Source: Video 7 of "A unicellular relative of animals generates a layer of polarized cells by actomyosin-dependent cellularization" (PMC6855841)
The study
The authors follow synchronized cultures of S. arctica, a unicellular relative of animals that grows as a coenocyte (one round cell with many nuclei) and later divides into many newborn cells, a step called cellularization. They use live and fixed imaging, gene expression profiling and drugs.

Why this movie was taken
There are no genetic tools in this species, so conserved cytoskeletal components were targeted with small molecules. Cells were pre-grown for 54 h at 12°C and stained with FM4-64 (red), a plasma membrane dye. Six panels, left to right, labelled: DMSO (solvent control); LatA (depolymerizes actin); CK666 (inhibits Arp2/3); SMIFH2 (inhibits formins); MBC (carbendazim, depolymerizes microtubules); Blebbistatin (inhibits myosin II ATPase). Epifluorescence, one image every 10 min; the printed clock, read as h:min, runs from 00:00 to 15:00. File frames repeat some images. Panels differ in brightness. Scale bar 10 µm.

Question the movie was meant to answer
How does the plasma membrane of the coenocyte behave over time under each treatment compared with the DMSO control?

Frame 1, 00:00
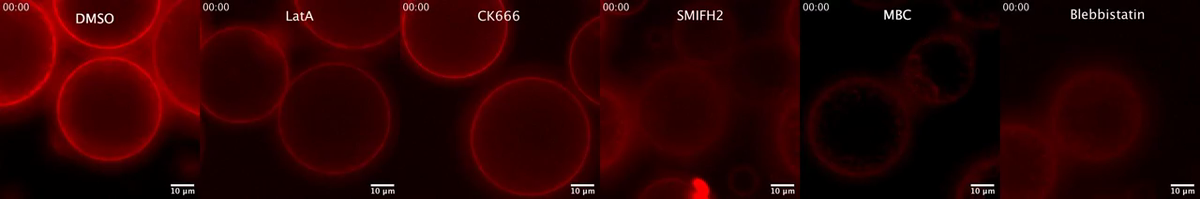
Each round body is one *S. arctica* coenocyte, a single cell inside a wall whose many nuclei share one cytoplasm after repeated division without cytokinesis. To make newborn cells, it must partition that cytoplasm with new plasma membrane. In other cellularizing systems, such as the fly embryo, membrane grows inward between nuclei, with actin and myosin II shaping the advancing fronts and microtubules helping to position them and deliver membrane. The drugs ask which parts this relative of animals needs: actin filaments themselves (LatA), branched (Arp2/3) or formin-built filaments, microtubules, or myosin II activity.

At 00:00 the coenocytes appear to be still undivided. In DMSO, LatA and CK666, FM4-64 marks one smooth, continuous membrane around each main cell, roughly 45–55 µm across, with no partitions crossing the interior. The SMIFH2 and blebbistatin cells, about 40 µm across, also look round and unpartitioned, but their membranes are too faint and blurred to exclude small folds. The MBC coenocyte has a closed outline with small FM4-64 spots just beneath it, and its smaller neighbour, about 31 µm across, is patchier; these could be endocytosed dye, vesicles or early infoldings, and one frame cannot show whether microtubule loss caused them. Basic coenocyte shape is thus present in every condition at the start.

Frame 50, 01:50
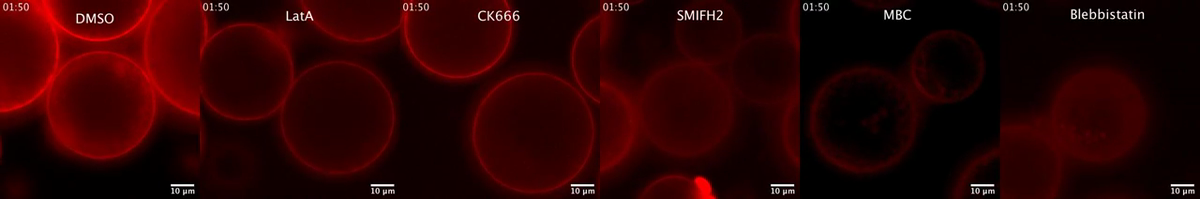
The DMSO coenocyte is still undivided, but FM4-64-labelled membrane has probably begun to gather just inside its surface. From about 00:30 a hazy patch persists beneath one part of the cortex, and by 01:30 a diffuse band of signal lies under much of the rim, with no partition reaching inward. This could be early infolding, membrane delivered or endocytosed at the cortex, or dyed surface blurred into view by a focus shift; only a resolved inward front would separate these.

The LatA and CK666 cells keep a smooth rim and clear interior. That cannot yet be called a block, because the control has not visibly divided either. The SMIFH2 cell also shows no resolved internal membrane.

In MBC, the large coenocyte carries an irregular membrane cluster inward: it appears about 10 µm beneath one side of the surface by 00:40 and lies roughly 8 µm nearer the centre by 01:50, losing its link to the rim. Dyed membrane can therefore still move through the cytoplasm in the drug, probably as clumped endosomes carried by actin-based transport or cytoplasmic flow; misplaced infolding is less likely, because nothing ties it to the surface. In blebbistatin, a few spots appear near one edge from about 00:40, too sparse to count as partitions.

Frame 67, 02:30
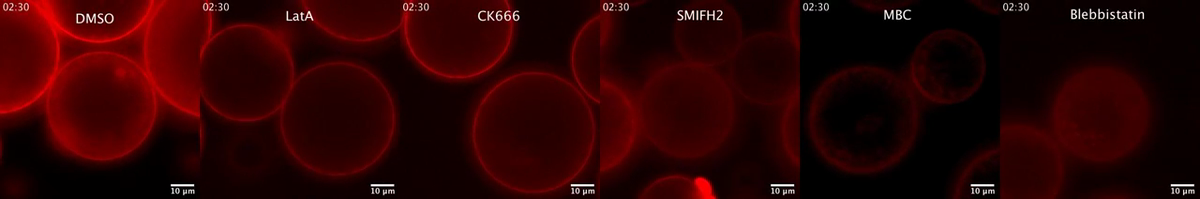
No coenocyte partitions its cytoplasm in these 40 minutes: each keeps one continuous, unbroken surface membrane, so the control is still in a pre-division phase and no drug can yet be said to block division.

In DMSO, the hazy FM4-64 patch beneath the cortex resolves by 02:10 into a small rounded spot that stays in place without extending inward. A local endosome or vesicle cluster now seems more likely there than an advancing membrane front, and the diffuse band under the rim has not sharpened into infoldings either.

In MBC, the deep membrane cluster shrinks and blurs from about 02:20, and the sparse spots in blebbistatin fade over the same period. Neither structure behaves like a stable partition anchored to the surface; they are probably mobile endosomes dispersing or drifting out of the focal plane, which weakens the misplaced-infolding reading for MBC. LatA, CK666 and SMIFH2 cells show no new internal membrane.

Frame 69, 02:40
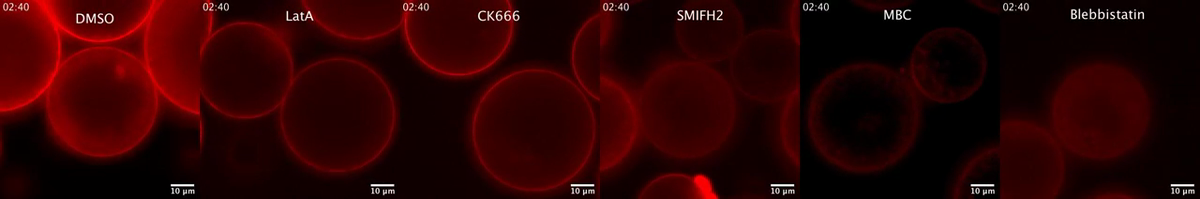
No coenocyte begins to divide in these 10 minutes. In DMSO, FM4-64 still outlines one smooth surface membrane, and the band beneath it stays diffuse with no inward fold. The small rounded spot under the cortex keeps its place and does not lengthen inward, which continues to fit a local endosome or vesicle cluster. The control's slight displacement against its neighbour carries the whole outline with it, so it is passive movement rather than cortical contraction.

In MBC, a faint membrane cluster remains deep in the large coenocyte while the rim looks softer. The fading noted earlier may therefore be mostly focal drift, and dispersal of the cluster should not be assumed. The smaller MBC neighbour keeps its spots near the surface. LatA, CK666, SMIFH2 and blebbistatin cells show no new internal membrane, but with the control also undivided, this still says nothing about which cytoskeletal parts are required.

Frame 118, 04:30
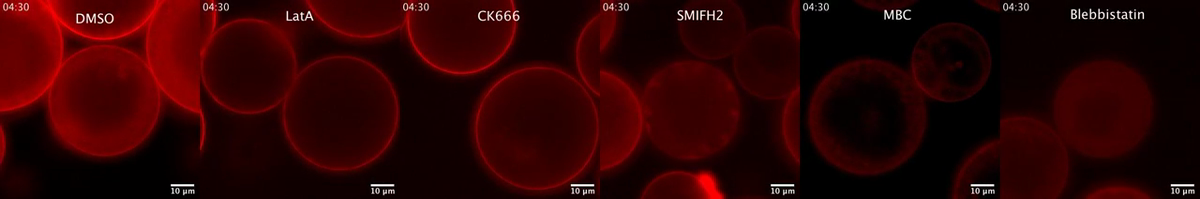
Still no coenocyte has partitioned its cytoplasm, but membrane is becoming uneven at the cortex of the formin-inhibited cell. The SMIFH2 coenocyte, featureless until about 03:50, shows small FM4-64 patches at its edge by 04:10, and more around the periphery by 04:30. These may be clustered endocytic vesicles or short, irregular infoldings made without normal formin-built actin; none yet extends inward.

In DMSO, the rounded subcortical spot fades after about 03:10 to a faint trace while the surface stays smooth. A membrane front should persist or advance, so this further supports a vesicle cluster dispersing or leaving focus.

In MBC, the smaller coenocyte's spots keep rearranging and some move deeper, so membrane compartments remain mobile despite the drug, perhaps by actin-based transport or diffusion. The larger cell keeps its faint central cluster beneath a broad, grainy cortex. LatA stays clear inside, CK666 has only a weak internal haze, and blebbistatin shows no resolved infolding.

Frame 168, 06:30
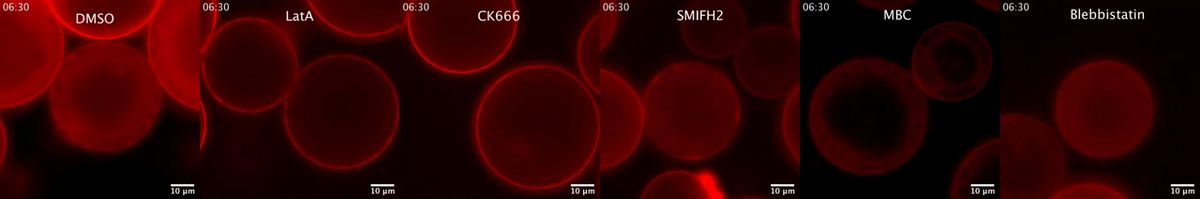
The DMSO coenocyte may now be starting to cellularize. Its surface stays smooth over a diffuse subcortical band until 06:10; at 06:30 the clean FM4-64 rim gives way to a mottled, slightly uneven band around the periphery. Many short infoldings forming together beneath the surface would look like this, probably as actin and myosin organize membrane around cortical nuclei. Adjacent outlines stay fairly sharp, which argues against a general focus shift, but one frame without resolved partitions is not proof.

LatA and CK666 cells keep smooth rims and gain no folds. If the control's change persists, their unchanged surfaces will begin to be informative. In SMIFH2, the peripheral patches persist to about 05:50, then become fewer and fainter without growing inward, favouring vesicle clusters or abortive folds over advancing partitions.

In MBC, the smaller cell's bright internal spots fade after 05:30, leaving a hazy inner ring, and the larger cell loses its central cluster while its cortex stays grainy; dispersal or focus could explain both. Blebbistatin brightens at 06:30 but remains unpartitioned.

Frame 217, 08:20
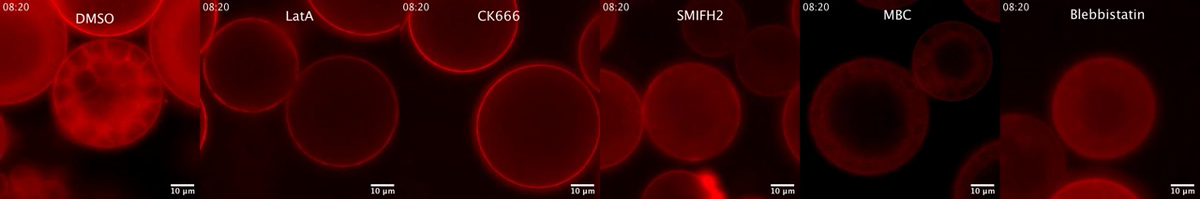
The DMSO coenocyte cellularizes in this interval, and its membrane ingrowth is quick. Short FM4-64 lines stand in from the surface by 06:40, confirming the tentative start at 06:30. They lengthen together around the rim, the dim centre shrinks, and the fronts meet near the middle by about 07:10: some 24 µm in roughly 40 min, or 0.6 µm/min, close to the 0.55 µm/min reported for this species (PMC13710129). Actomyosin probably guides the fronts while vesicles supply membrane. Between 07:10 and 07:20 the radial folds give way to rounded, dim-cored compartments throughout the cell. This is probably the "flip", the abrupt step in which newly closed cells detach from one another after furrows converge (PMC13710129). The compartments, each perhaps holding one nucleus, then keep their places inside the round outline to 08:20 while FM4-64 brightens, as dye entering between them would do.

By 08:00 small rounded bodies crowd nearby, probably newborn cells of another control coenocyte; the large DMSO neighbours remain smooth.

LatA, CK666 and blebbistatin cells form no partitions. SMIFH2's peripheral patches fade into an almost even rim, so if they were infoldings they were abortive. MBC cells keep thick cortices with small dim pockets. The contrast with the control is now real, but its unsynchronized neighbours mean delay cannot be told from block.

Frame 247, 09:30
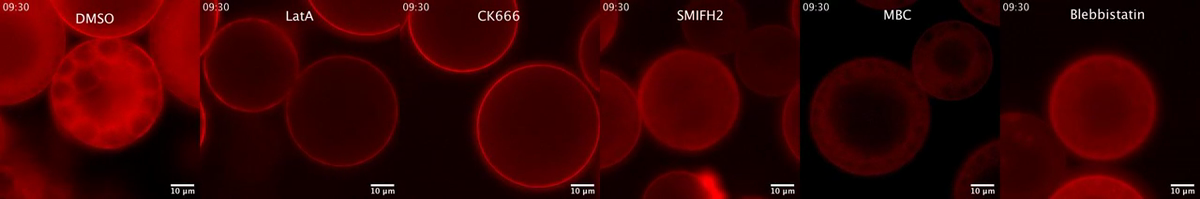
The DMSO coenocyte is holding its newly partitioned cells inside one shared outline. The radial FM4-64 walls neither deepen nor retract between 08:20 and 09:30; the rim compartments look slightly rounder, with scalloped inner ends, and keep their places. This pause is expected if ingrowth and flip are already finished: the newborn cells mature, and probably prepare for opening of the wall, before they are let go. In the study's other control recordings, partitioned cells likewise wait about three to five hours inside the round outline. Closure of each compartment is not resolved here, but a stable pattern fits finished cells better than furrows still advancing. The deeper round, membrane-edged body persists and may be an inner cell or a vacuole.

The small bodies near this coenocyte resolve best at 08:40 as several rounded outlines about one newborn cell wide, so another control coenocyte has probably already released its cells, while the large DMSO neighbours are still undivided.

In MBC, the cortical rings of both cells contain small dim pockets, probably nuclei or vacuoles excluding dye, but no furrows. LatA, CK666, SMIFH2 and blebbistatin cells remain unpartitioned; SMIFH2's displacement is passive. An hour's further lag strengthens the contrast without excluding delay.

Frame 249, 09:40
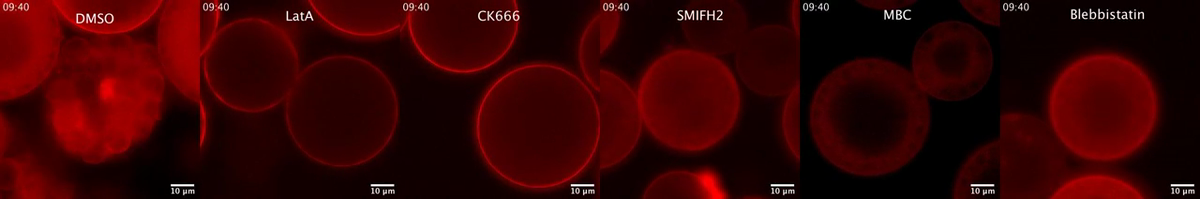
The DMSO coenocyte starts releasing its newborn cells: within this 10-minute step the shared round outline is lost, and the ring of compartments gives way to a lumpy mass with rounded lobes bulging at its edge. Each lobe, roughly 10 µm across, has its own curved FM4-64 outline, so the compartments are now separate or nearly separate cells, rounding up as the layer that confined them opens. Rupture of the coenocyte wall would do this, probably by local weakening plus pressure from the packed cells, though the wall itself is not labelled. The step comes about three hours after first ingrowth and two hours twenty minutes after the flip-like change. Other control coenocytes in this study pass through the same scalloped mass just before their cells spread out, so release fits better than a second internal rearrangement. The intense internal spot is new; it could be membrane left over or crowded between cells, or a dye-filled compartment. Some blur is focus, but it would not create a scalloped edge.

A large DMSO neighbour now has small pits along its smooth rim, possibly the first infoldings of its own division. LatA, CK666, SMIFH2, MBC and blebbistatin coenocytes do not change.

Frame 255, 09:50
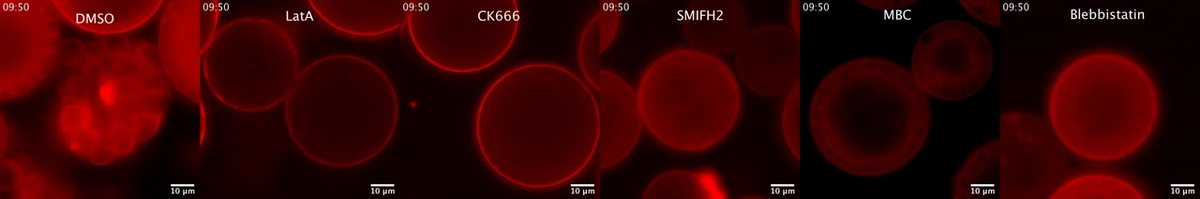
The DMSO newborn cells keep their new, separate form: the lobes seen at 09:40 persist and more of them resolve as rounded bodies with their own FM4-64 outlines, including a nearly complete one at the side of the mass. Persistence argues against a transient focus effect and supports release from a shared outline. Adjacent cells shift only slightly relative to one another and stay packed together, so they are probably still held by remnants of the wall, by adhesion or by crowding among the surrounding coenocytes. Complete separation of every cell is not proven in one focal plane. The bright internal spot remains and a smaller one appears near the edge, perhaps membrane or dye trapped between cells.

The large DMSO neighbours on both sides are beginning to divide. One has a row of short inward folds around its visible rim where it had only small pits ten minutes before, and the other shows its first fine streaks, so the controls cellularize hours apart. LatA, CK666, SMIFH2 and blebbistatin coenocytes remain undivided. In MBC, small dim pockets dot the cortex, still without furrows.

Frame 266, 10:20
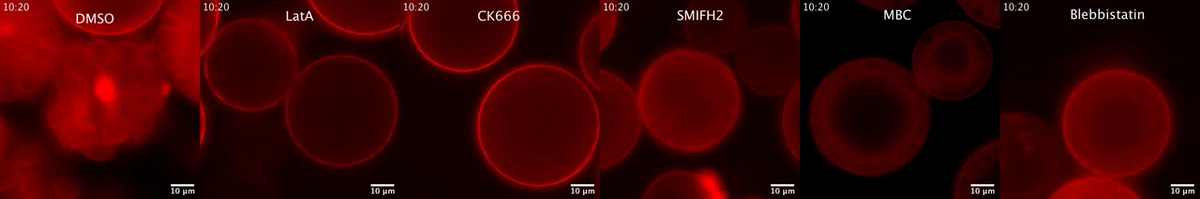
The released DMSO cells stay a cohesive cluster and keep adjusting against one another. Between 09:50 and 10:10 the cluster's outline becomes less round while individual cells remain outlined by FM4-64, and none leaves. Separate cells without a taut common surface would settle this way, though their own motility cannot be excluded. The intense internal spot persists, so it is a stable membrane or dye accumulation; the weaker outlines at 10:20 are probably focus, not re-fusion.

Both large DMSO neighbours are now taking membrane inward. The one with folds at 09:50 has longer inward streaks by 10:00 and a mottled interior by 10:20, as if its fronts were converging after about 30–40 min; the other carries a row of fine streaks around its rim from 10:10. They started some three hours after the first coenocyte, so control cells divide asynchronously.

The blebbistatin coenocyte jumps sideways at 10:00 and drifts partly back, intact and round, so the movement is passive. Two small spots beneath its membrane at 10:10 are gone by 10:20, fitting endosomes passing through focus rather than furrows. LatA, CK666, SMIFH2 and MBC cells remain unpartitioned.

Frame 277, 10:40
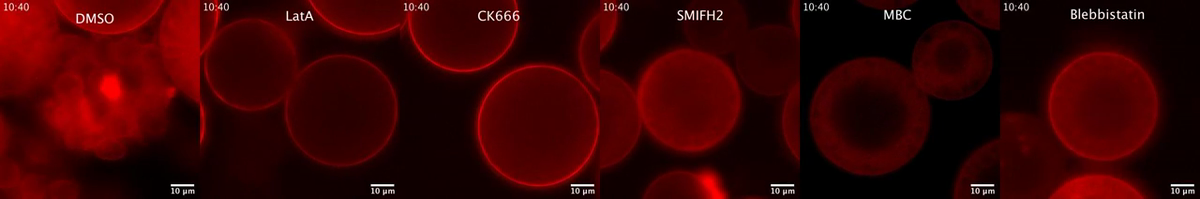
The released DMSO cluster is loosening into more distinct cells without shedding any. At 10:30 its cells sharpen and darker gaps appear between some of them. By 10:40 the cluster's edge is more ragged, with a rounded, FM4-64-outlined body at its lower margin. Cells that no longer share a surface would settle apart like this while wall remnants or residual adhesion hold them together. Better focus explains some of the sharpening, but the rearranged cells support my view that the 10:20 fading was not re-fusion. The intense internal spot stays with the cluster.

A large neighbour on one side shows a row of fairly regular inward streaks at its rim at 10:30, and at 10:40 several still run inward from the surface, so many furrows are advancing together there. The opposite neighbour, whose streaks came first, has lost them and is hazy and mottled; its fronts have probably met, although blur hides the result.

The blebbistatin coenocyte shifts again at 10:30 but stays round, with only faint cortical mottling and no furrows. LatA, CK666 and SMIFH2 cells remain smooth, and MBC cells keep their dim cortical pockets without partitions.

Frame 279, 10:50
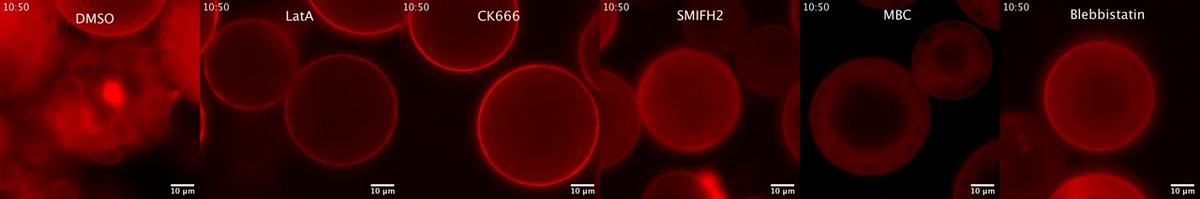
The released DMSO cells keep behaving as a group that has not yet dispersed. The rounded body at its lower margin, previously visible mainly by its outer edge, now shows FM4-64 along its inner side too, giving an almost closed outline roughly 10 µm across. This strengthens the case that membrane surrounds individual newborn cells, although one focal plane cannot exclude a remaining bridge. That body shifts slightly against its neighbours, while thin curved membranes bound cells on the opposite side. Settling after loss of the common surface would explain this; sharper focus accounts for part of the clarity, and active crawling cannot be ruled out. The intense internal spot stays put.

The large DMSO neighbours differ in stage. One still carries faint inward streaks; the opposite one, whose streaks came first, is hazy inside but has a dim pocket under its rim, perhaps an early compartment; the neighbour above keeps a smooth visible rim.

The blebbistatin coenocyte again moves bodily without deforming, which is passive. LatA, CK666, SMIFH2 and MBC cells remain unpartitioned, now about four hours after clear control ingrowth.

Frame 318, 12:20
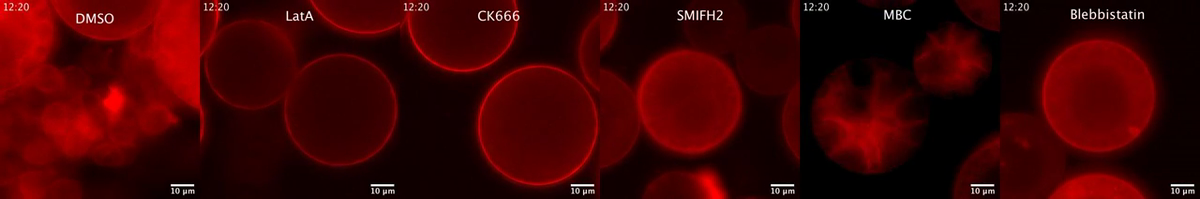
The MBC-treated coenocyte now partitions its cytoplasm, so disrupted microtubules do not block membrane ingrowth. Its cortex is unfurrowed at 11:30; at 11:40 FM4-64 marks the first short, unevenly placed stubs at the rim, they lengthen by 12:00, and at 12:20 they meet in a bright centre around unequal, dim-cored compartments. That is about 26 µm in 40 min, as fast as in the control. The smaller neighbour follows, patchy at 12:00 and deeply folded by 12:20. Actomyosin probably drives the fronts; in other work MBC makes furrow spacing irregular and ingrowth uncoordinated (PMC13710129). Incomplete drug action is possible, and collapse is not excluded. Onset is five hours after the central control but only two after its side neighbours, so the lag cannot be blamed on the drug alone.

In DMSO, the cluster opens over a wider area, with one free cell about 11 µm across standing apart from 11:00: newborn cells are dispersing. One large neighbour shows a row of dim-cored compartments beneath its rim by about 11:30, so a second control has partitioned.

The blebbistatin cell gains a small spot by its membrane, faint at 11:00 and brighter by 12:20: a local accumulation or abortive fold, not a partition. LatA, CK666 and SMIFH2 cells remain undivided.

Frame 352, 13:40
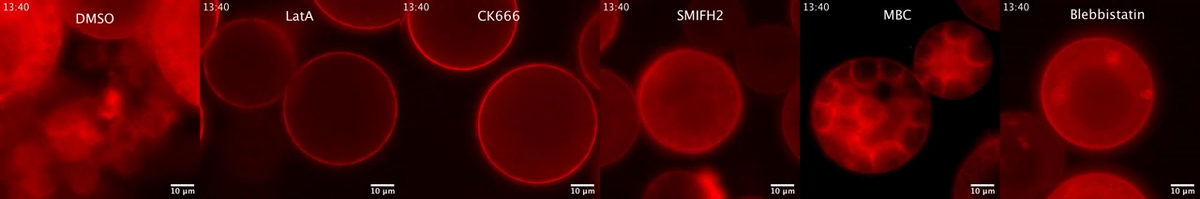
The MBC-treated coenocyte completes a flip-like reorganization and then keeps a stable set of compartments, which makes the collapse I left open at 12:20 unlikely. Between 12:30 and 13:00 its radial folds give way to rounded, dim-cored bodies with curved FM4-64 walls, as in the control after its furrows met; by 13:10 more outlines appear deeper inside, and most then hold their place to 13:40 while the signal brightens. From first stubs to rounded compartments takes roughly 80 min here, against about 40–50 min in the control, in line with the 70 and 40 min reported with and without MBC (PMC13710129). The smaller neighbour shows similar walls by 13:00–13:10. The compartments are unequal, probably because nuclei or furrows are poorly spaced without microtubules. The darkest round body may be a vacuole. Both cells keep a round outline, so nothing has been released.

In blebbistatin, a second membrane-side patch sharpens by 13:20 and a third by 13:40. All are displaced around the cortex in the same sense, so the cell is probably rolling. They remain isolated accumulations or abortive folds that do not spread into furrows.

DMSO newborn cells remain loosely clustered, beside a neighbour that keeps its peripheral compartments. LatA, CK666 and SMIFH2 coenocytes stay undivided.

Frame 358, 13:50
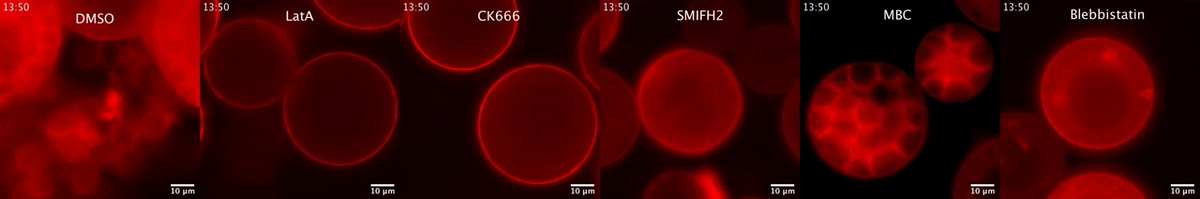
The MBC-treated coenocyte keeps its enclosed compartments inside a round outline, with no sudden rearrangement. A compartment near the middle, partly outlined at 13:40, now has a more complete curved FM4-64 boundary, and several peripheral ones look rounder. Cells rounding up within the wall would produce this, though a small focus change could contribute and closure is not shown. The whole cell shifts about 2 µm away from its smaller neighbour, carrying its network and the dark round body along, so this is passive movement. Both outlines stay round, so both cells are in the same holding phase that the control showed between its flip-like change and release. Here the compartments have been in place for less than an hour, against about two hours twenty minutes of waiting in the control, so the absence of release does not yet mean microtubules are needed for it.

The blebbistatin cell's membrane-side spots persist without lengthening into furrows. LatA, CK666 and SMIFH2 coenocytes remain undivided, and the DMSO newborn cells stay loosely clustered without visible rearrangement.

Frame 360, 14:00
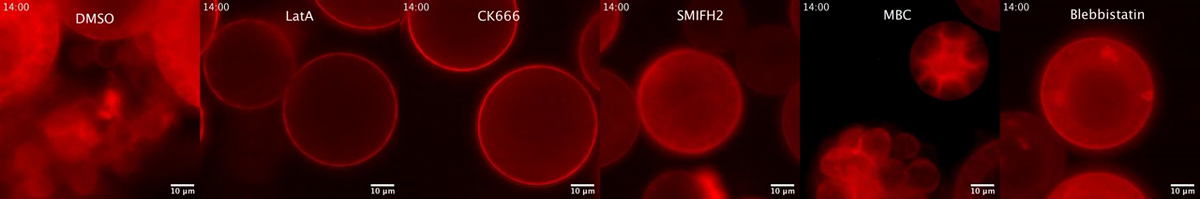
The large MBC-treated coenocyte releases its contents within this 10-minute step: its round outline and shared surface are gone, replaced by a loose group of rounded bodies displaced by roughly half a cell diameter. Several bodies, about 10–13 µm across, have their own FM4-64 outlines and bulge or sit apart from the main mass. The partitions seen earlier therefore probably enclosed real cells, which rounded up and moved off once the wall opened. Mechanical rupture, or another cluster drifting in, cannot be excluded.

This comes about two hours twenty minutes after first ingrowth and an hour after the compartments rounded up, no later than in the control, so normal microtubules seem dispensable for release, if the drug worked fully. One body about 20 µm wide, still with bright internal membrane, may be incompletely divided or several overlapping cells, consistent with uneven partitioning.

The smaller MBC neighbour stays round and partitioned, so release is asynchronous. Blebbistatin's membrane-side spots remain isolated; LatA, CK666 and SMIFH2 coenocytes are still undivided.

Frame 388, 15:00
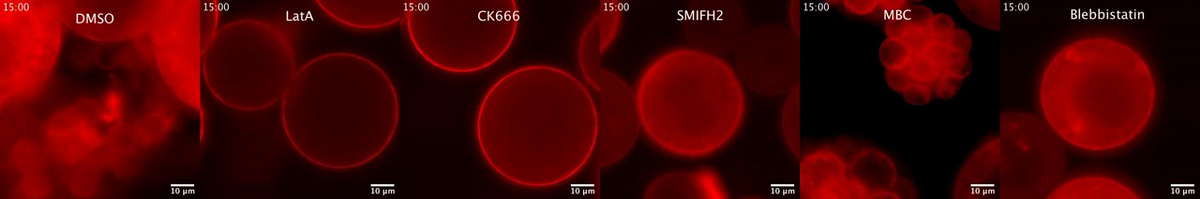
The smaller MBC-treated coenocyte now releases too. Until 14:30 it keeps a smooth outline over a few large, unequal compartments; at 14:40 rounded lobes suddenly break that outline, and by 15:00 many have their own curved FM4-64 boundaries while the cluster widens by a few micrometres. These are probably newborn cells freed as the wall opens, and a second case makes mechanical rupture or drift-in less likely for the larger cell. Ingrowth to release takes about 2 h 40 min here, close to the control. Among the larger cell's progeny, a dim-cored round body about 18 µm across stands beside others of 10–13 µm, so partitioning was uneven, although it could be a swollen cell or vacuole.

LatA, CK666 and SMIFH2 coenocytes end undivided, and blebbistatin's spots, still shifting round the cortex together, never become furrows, about eight hours after control ingrowth. This supports a need for actin, Arp2/3, formins and myosin II activity. However, few cells are shown, the drugs have off-targets, and one DMSO neighbour still looks smooth, so permanent block is unproven. Another DMSO neighbour keeps its peripheral compartments without releasing them, and the newborn cells barely move.

